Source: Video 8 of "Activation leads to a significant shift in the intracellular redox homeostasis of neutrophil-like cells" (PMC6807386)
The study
The authors made a human myeloid leukaemia line, PLB-985, that stably expresses the redox sensor roGFP2 in the cytoplasm. Cells are differentiated into neutrophil-like cells with DMSO and interferon-gamma, and sensor readings are taken when they meet a chemical stimulant or bacteria.

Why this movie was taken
It is one of a set of single-cell movies (Videos 2-9); this one follows "Cell 7". Cells were mixed with IgG-opsonised E. coli, about 100 bacteria per cell, and imaged live by confocal microscopy. roGFP2 is excited at 405 and 488 nm; a higher 405/488 ratio means a more oxidised sensor. The opening card shows a green field (presumably roGFP2) with cells 1-8 outlined, and a ratio-time plot. The closing card shows ratiometric images at 0 and 48.45 min, false-coloured from blue (0.1, low) to red (1.0, high). Whether the bacteria (mCherry-labelled in the related figure) are shown between the cards is unsure. Printed time: 0-48.45 min. Frame interval and scale are not given.

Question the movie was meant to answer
Does the sensor ratio in this individual cell change during incubation with bacteria, and if so, when and how fast?

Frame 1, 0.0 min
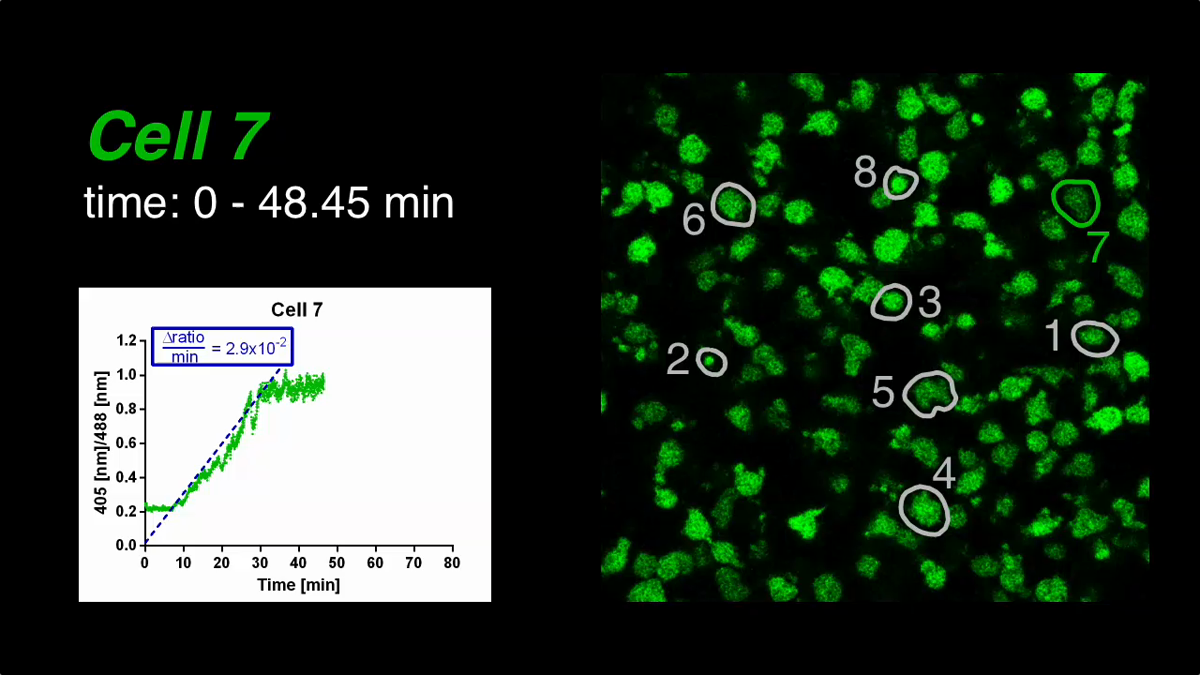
The cells are PLB-985 leukaemia cells differentiated into neutrophil-like phagocytes, which normally grip IgG-coated bacteria through Fc receptors, engulf them and assemble NADPH oxidase on the phagosome membrane. In neutrophils generally, the oxidase makes superoxide inside the phagosome; this becomes hydrogen peroxide, which myeloperoxidase can convert to hypochlorous acid. The experiment asks whether such oxidants reach the phagocyte's own cytoplasm faster than its glutathione and thioredoxin systems can remove them. Cytosolic roGFP2 reports this: its two engineered cysteines form a disulfide when oxidised, raising the 405/488 ratio, normally in exchange with glutathione through glutaredoxin, although strong oxidants may act on it directly.

The cells express roGFP2 at varied levels, and Cell 7 is rather dim, but a ratio largely cancels expression differences. At time zero Cell 7 holds its sensor mostly reduced, with a steady ratio near 0.22. The opening plot already summarises what follows: the cytoplasm stays reduced for about 7-8 min, perhaps while bacteria make contact, then oxidises to about 0.9 by 30 min, with a brief dip near 28 min, and plateaus. The plateau may mean a fully oxidised sensor rather than a new redox balance. No bacteria are visible here, so uptake cannot yet be linked to the rise.

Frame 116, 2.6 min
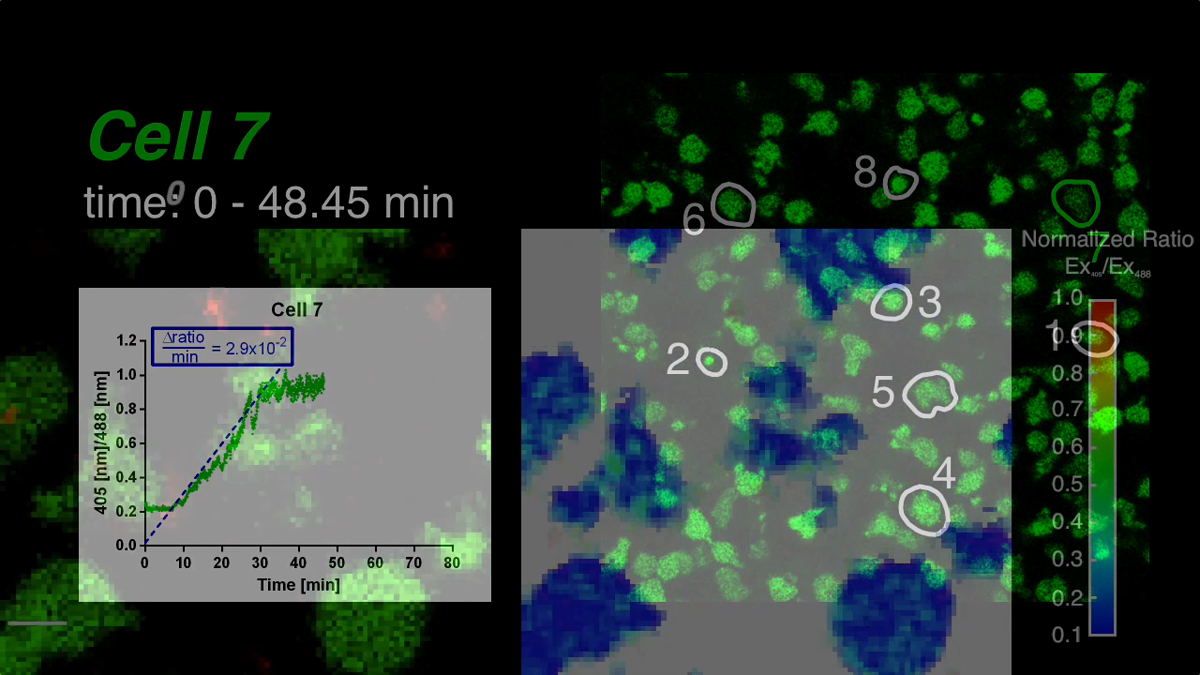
No biological time has passed: the recording is only now fading in, and its own clock still reads 0. The close view shows that the whole neighbourhood around Cell 7, not just that cell, starts with a reduced cytosol. The phagocytes lie at the low end of the ratio scale, about 0.1-0.3, matching the plot's baseline near 0.22. Glutathione and thioredoxin systems, fed by NADPH, are probably keeping roGFP2's cysteines as free thiols.

Small red-channel patches, probably the mCherry-labelled E. coli, now appear between the phagocytes, and one or two may touch a cell edge. The earlier note found no bacteria, but this view apparently includes them, so contact and oxidation may be comparable in time. They look sparse for a dose of about 100 per cell, perhaps because most have not yet settled into the focal plane. Slow delivery could then explain part of the 7-8 min lag, as could the time needed for engulfment and oxidase assembly.

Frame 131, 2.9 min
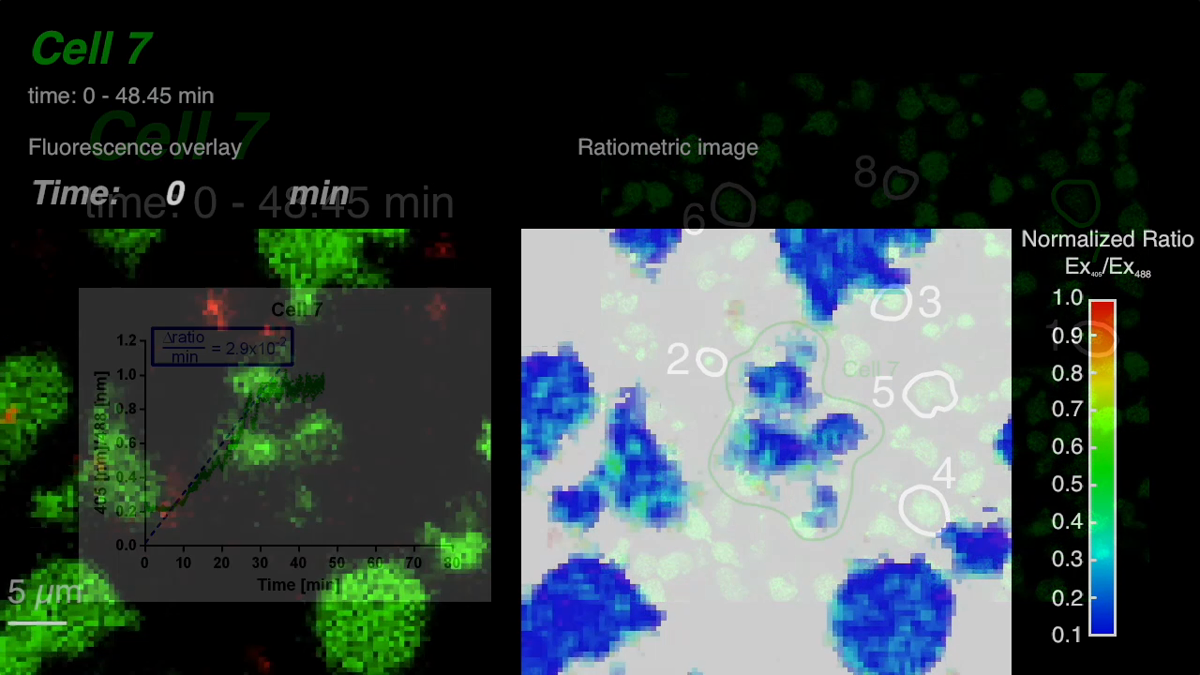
Cell 7 is still at time zero, with a reduced cytosol; the stronger signals come from the recording fading in. What is new is its shape. The outline groups several sensor-containing patches as one cell about 15-19 µm across, against about 10 µm for a round neighbour. Cell 7 is therefore probably spread and lobed, with cytoplasm too thin or too dim to register between the thicker parts. Gaps left by sensor-free organelles, or separate cell pieces enclosed by one outline, are also possible. All the patches read low, about 0.1-0.3, so none has an obvious oxidative head start.

The overlay's red-channel patches are about 2 µm or smaller, fitting single E. coli or small groups. One lies near Cell 7's upper lobe, but contact is uncertain and nothing shows engulfment. If that lobe oxidises first, local oxidant entry would be supported; a uniform rise would suggest that oxidant or the sensor itself mixes quickly through the cytosol.

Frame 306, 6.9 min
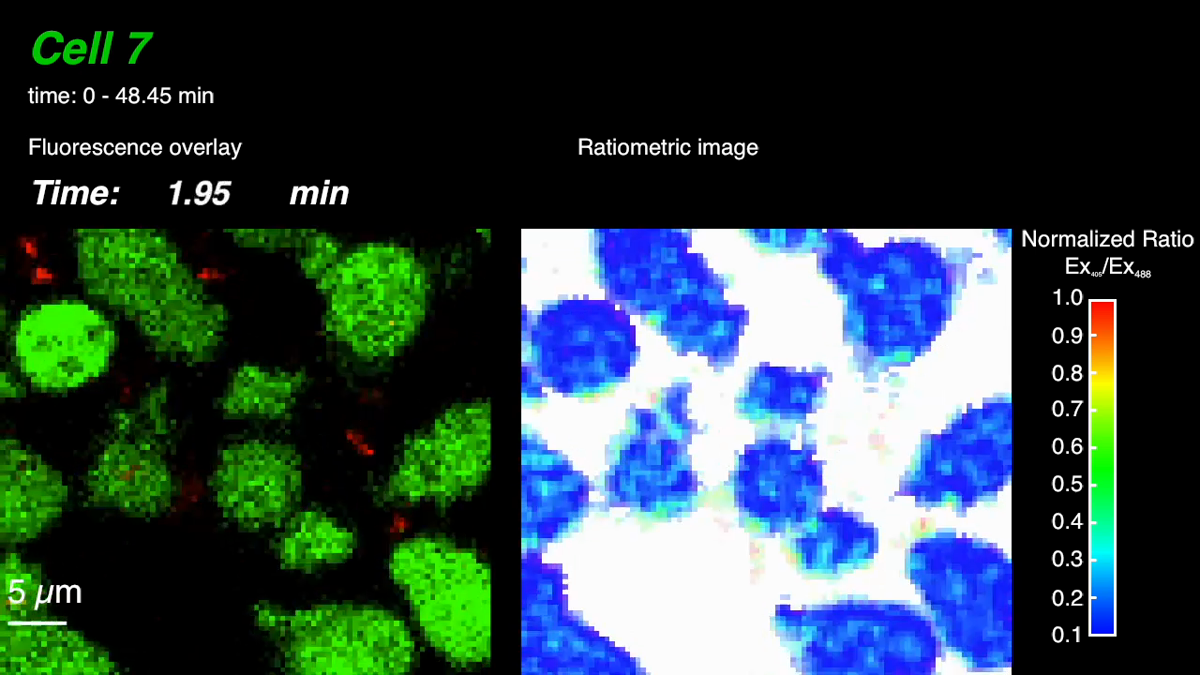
Cell 7 keeps its cytosol reduced through the first 1.95 min on the recording's clock: its sensor-filled parts stay near 0.1-0.3, as do its neighbours, fitting the plot's early baseline. Any oxidant made so far is too little, or is cleared too quickly, to shift roGFP2.

The patches fuse into one lobed body by 1.11 min, then appear as three compact pieces, the middle one about 7 µm across. The bridging supports a lobed cell, but the later separation keeps a cluster of touching cells possible. Crawling may contribute, yet neighbours also change outline and position within a minute, so a shifting focal plane or field probably explains much of this.

A bacterium-sized mCherry spot borders the lower lobe at 1.11 min but is not seen there at 1.95 min, so it gives no evidence of stable binding or uptake. Nearby, a rod about 2.5 µm long fits a free *E. coli*. A newly visible round neighbour has dark, sensor-excluding spots, perhaps vacuoles or phagosomes, with no clear mCherry inside.

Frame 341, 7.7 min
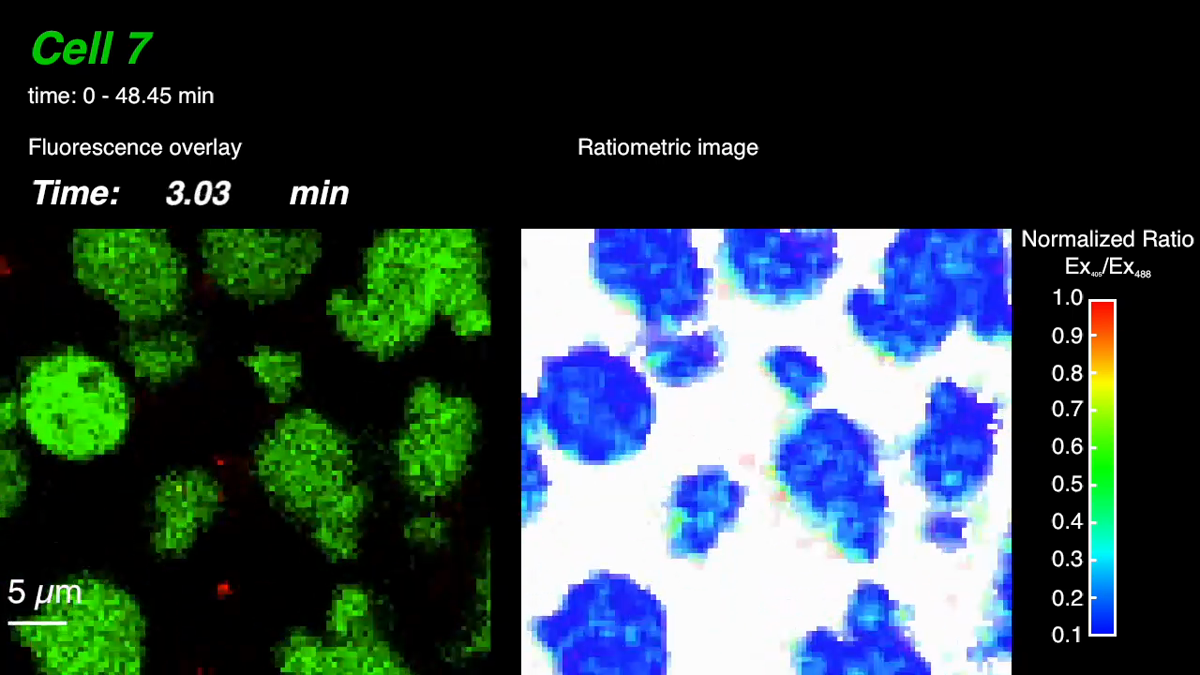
Cell 7 is changing shape while its cytosol stays reduced. At 3.03 min its parts still read about 0.1-0.3, as do its neighbours, so antioxidant capacity still outpaces any oxidant reaching roGFP2.

The lower piece shrinks by 2.31 min, is joined to the main body by a thin strand at 2.43 min, then broadens and merges into one tapered body about 14 µm long. This strengthens the case for the lower piece being a lobe of the same cell, probably reshaped by actin, though focal shift could contribute. The upper piece touches the body midway but is separate again, so its identity stays open.

No mCherry spot stays on Cell 7; faint ones touch its edge only briefly. A small neighbour has an mCherry spot overlapping its cytosol at 2.91 and probably 3.03 min, perhaps a bound or engulfed bacterium, without a clear ratio rise. A transient streak 8-9 µm long may be filamentous or chained *E. coli*, or a moving bacterium smeared during scanning.

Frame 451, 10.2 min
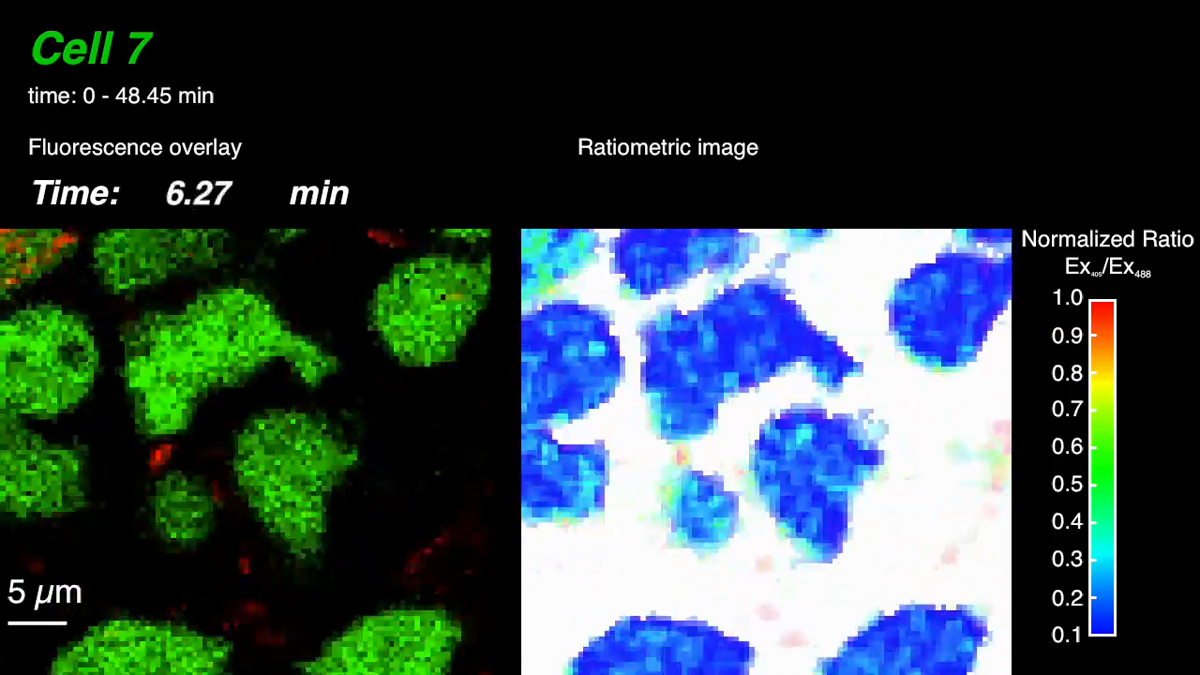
Cell 7 now meets bacteria repeatedly while keeping its cytosol reduced. An mCherry cluster sits between it and its small neighbour at 3.63-4.11 min, and a spot lies where the two cells touch at 5.19 min, yet Cell 7 still reads about 0.1-0.25 at 6.27 min. Contact therefore appears to precede oxidation, although nothing shows firm binding or uptake. The remaining lag probably covers engulfment, oxidase assembly or antioxidant buffering. Cell 7 also extends and retracts lobes, suggesting active actin remodelling.

The small neighbour carries overlapping mCherry at 3.63-4.11 min and later reads slightly higher, near 0.2-0.35, though it is dim and noisy. Farther away, a cell crossed by a roughly 9 µm mCherry filament reads about 0.3-0.5 in places. Because such a filament persists there, filamentous or chained *E. coli* now seems likelier than scan smear. A bright, lobed phagocyte crosses about 13 µm relative to a round neighbour, roughly 4 µm/min, consistent with crawling.

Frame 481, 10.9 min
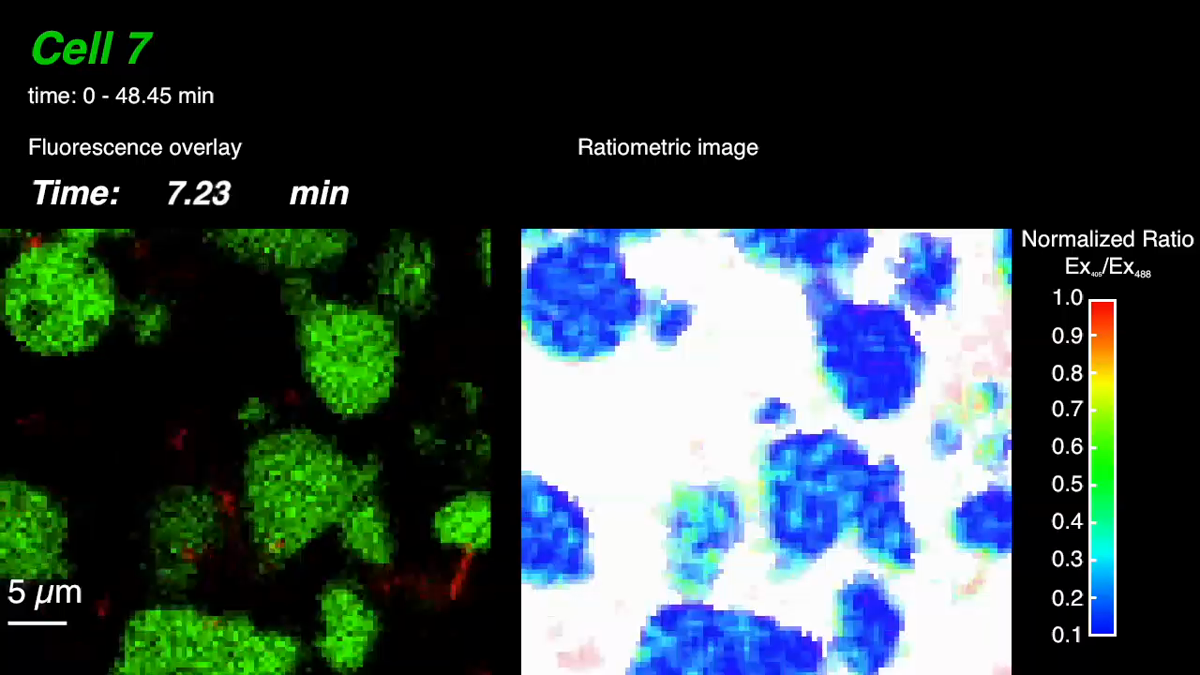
Cell 7 may have caught its first bacterium but still keeps its cytosol reduced. An mCherry spot only about 0.5-1 µm across, smaller than the rods outside, appears in its tapered lower end at about 6.5-6.6 min and recurs there, overlapping roGFP2, through 7.23 min. That is steadier than earlier contacts, but one optical plane cannot separate a piece of a bacterium, surface binding and engulfment. A brighter cluster, about 2.5 µm across, passes the same end but is not retained. Cell 7 also joins sensor-filled pieces beside it by 6.75 min, becoming notched and two-lobed; these may be its own protrusions or a touching cell.

Its ratio stays near 0.1-0.25, including around the spot. In the same cell line, a sensor inside the bacteria is oxidised within seconds of engulfment (PMC5839695), so slow oxidase assembly is not the likeliest reason. Either the bacterium is not yet enclosed, or Cell 7's antioxidants absorb what little oxidant one phagosome leaks.

The dim small neighbour, with mCherry in its lower part by 7.11-7.23 min, now reads about 0.2-0.4, tentatively suggesting earlier oxidation. The bright lobed phagocyte thins and disappears within a minute, probably leaving the focal plane.

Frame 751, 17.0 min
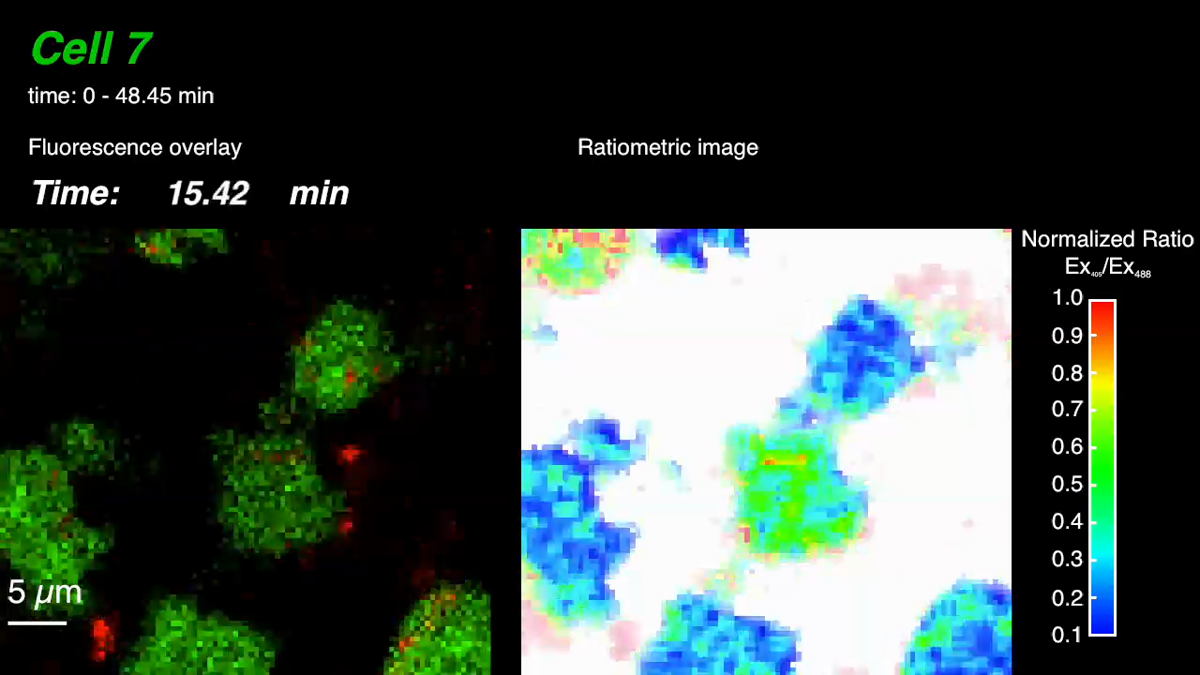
Cell 7 now visibly reaches out for bacteria, and its antioxidant systems begin to lose ground. mCherry rods first coat the facing edge of its neighbour. From about 9.1 min a thin sensor-filled process bridges the gap to them, and by 9.5-10.0 min a dark, sensor-excluding pocket about 2-3 µm wide, edged with mCherry, lies at the junction. That looks like a phagocytic cup or fresh phagosome, though one plane cannot prove closure. An mCherry rod inside the process is then carried into the end of Cell 7 by 10.4-11.3 min, as the cell stretches to about 20 µm and parts from its neighbour.

The faster oxidation starts within about a minute of this capture: the whole-cell ratio is near 0.2 at 8.6-9 min, about 0.3 by 10.8-11.3 and mostly 0.4-0.6 at 15.42, roughly 0.04 units per minute. By 10.7 min the bacteria-bearing end is no higher than the far end, which favours rapid mixing of oxidant or sensor. The band near 0.7-0.8 at 15.42 lies on an mCherry streak, so bacterial fluorescence could mimic local oxidation there. Cell 7's roGFP2 signal also dims by about 40%, as expected for 488-excited sensor on oxidation, though focus or bleaching may contribute.

Most neighbours stay near 0.1-0.3, but a phagocyte at the edge of the view is ahead of Cell 7, at about 0.45-0.6 by 11.5-13 min. Such spread argues against a shared extracellular oxidant; each cell probably responds to its own phagosomal oxidase.

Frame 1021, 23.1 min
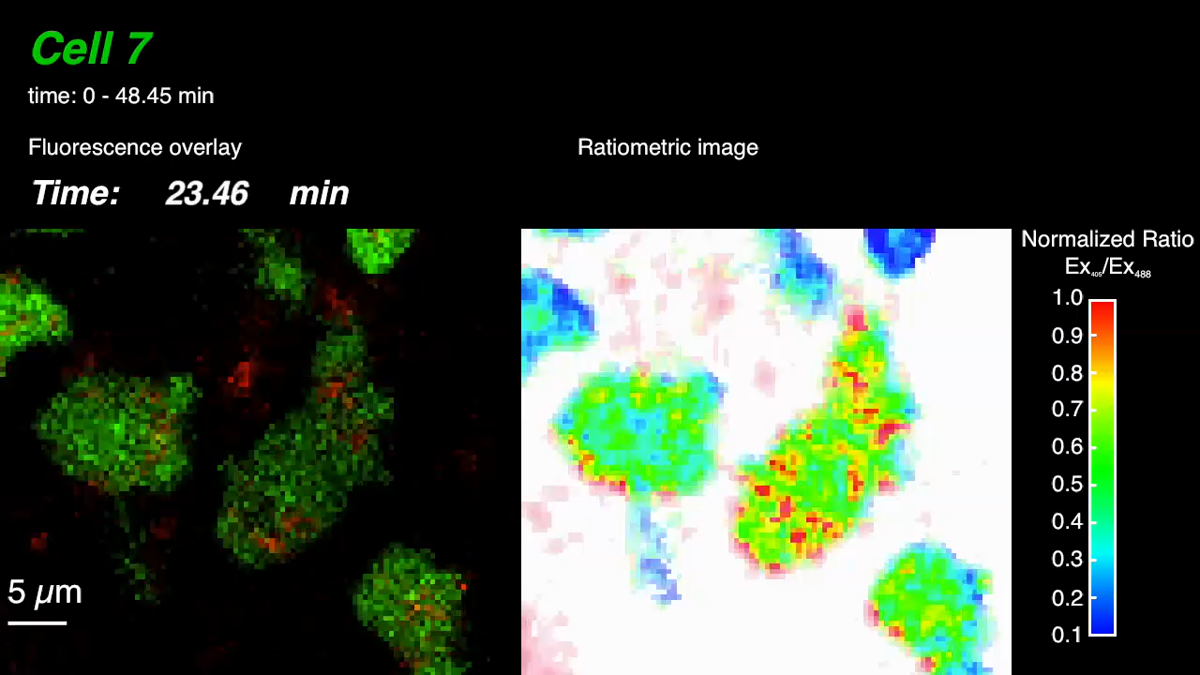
Cell 7 keeps oxidising at about its earlier pace, roughly 0.045 units per minute, to a noisy 0.5-0.8 (mean near 0.66) by 20.70 min; the ratio images then level off through 23.46. Until then oxidant delivery plainly exceeds repair by glutathione and thioredoxin. The levelling is uncertain: the plotted trace dips near 20 min and then keeps climbing, from about 0.46 to 0.61 by 23 min, so focus, cell thinning or the measured region may shape either record.

mCherry persists at one end of Cell 7 from about 16.4 min and at both ends from about 18, moving with the cell as it stretches to roughly 23-25 µm. It covers only about 5% of the cell, so few bacteria accompany this large redox change. They are probably held or internalised. Pixels of 0.9-1.0 often overlap the mCherry, where bacterial fluorescence may contribute, but the whole body is raised, and leaving out the mCherry pixels hardly alters its mean.

A neighbour touching Cell 7 near 18 min stays around 0.2-0.3 despite overlapping mCherry, so oxidation does not readily pass between cells and bacterial contact alone is insufficient. Two other bacteria-associated neighbours reach about 0.4-0.6 by 23.46, perhaps on later individual schedules.

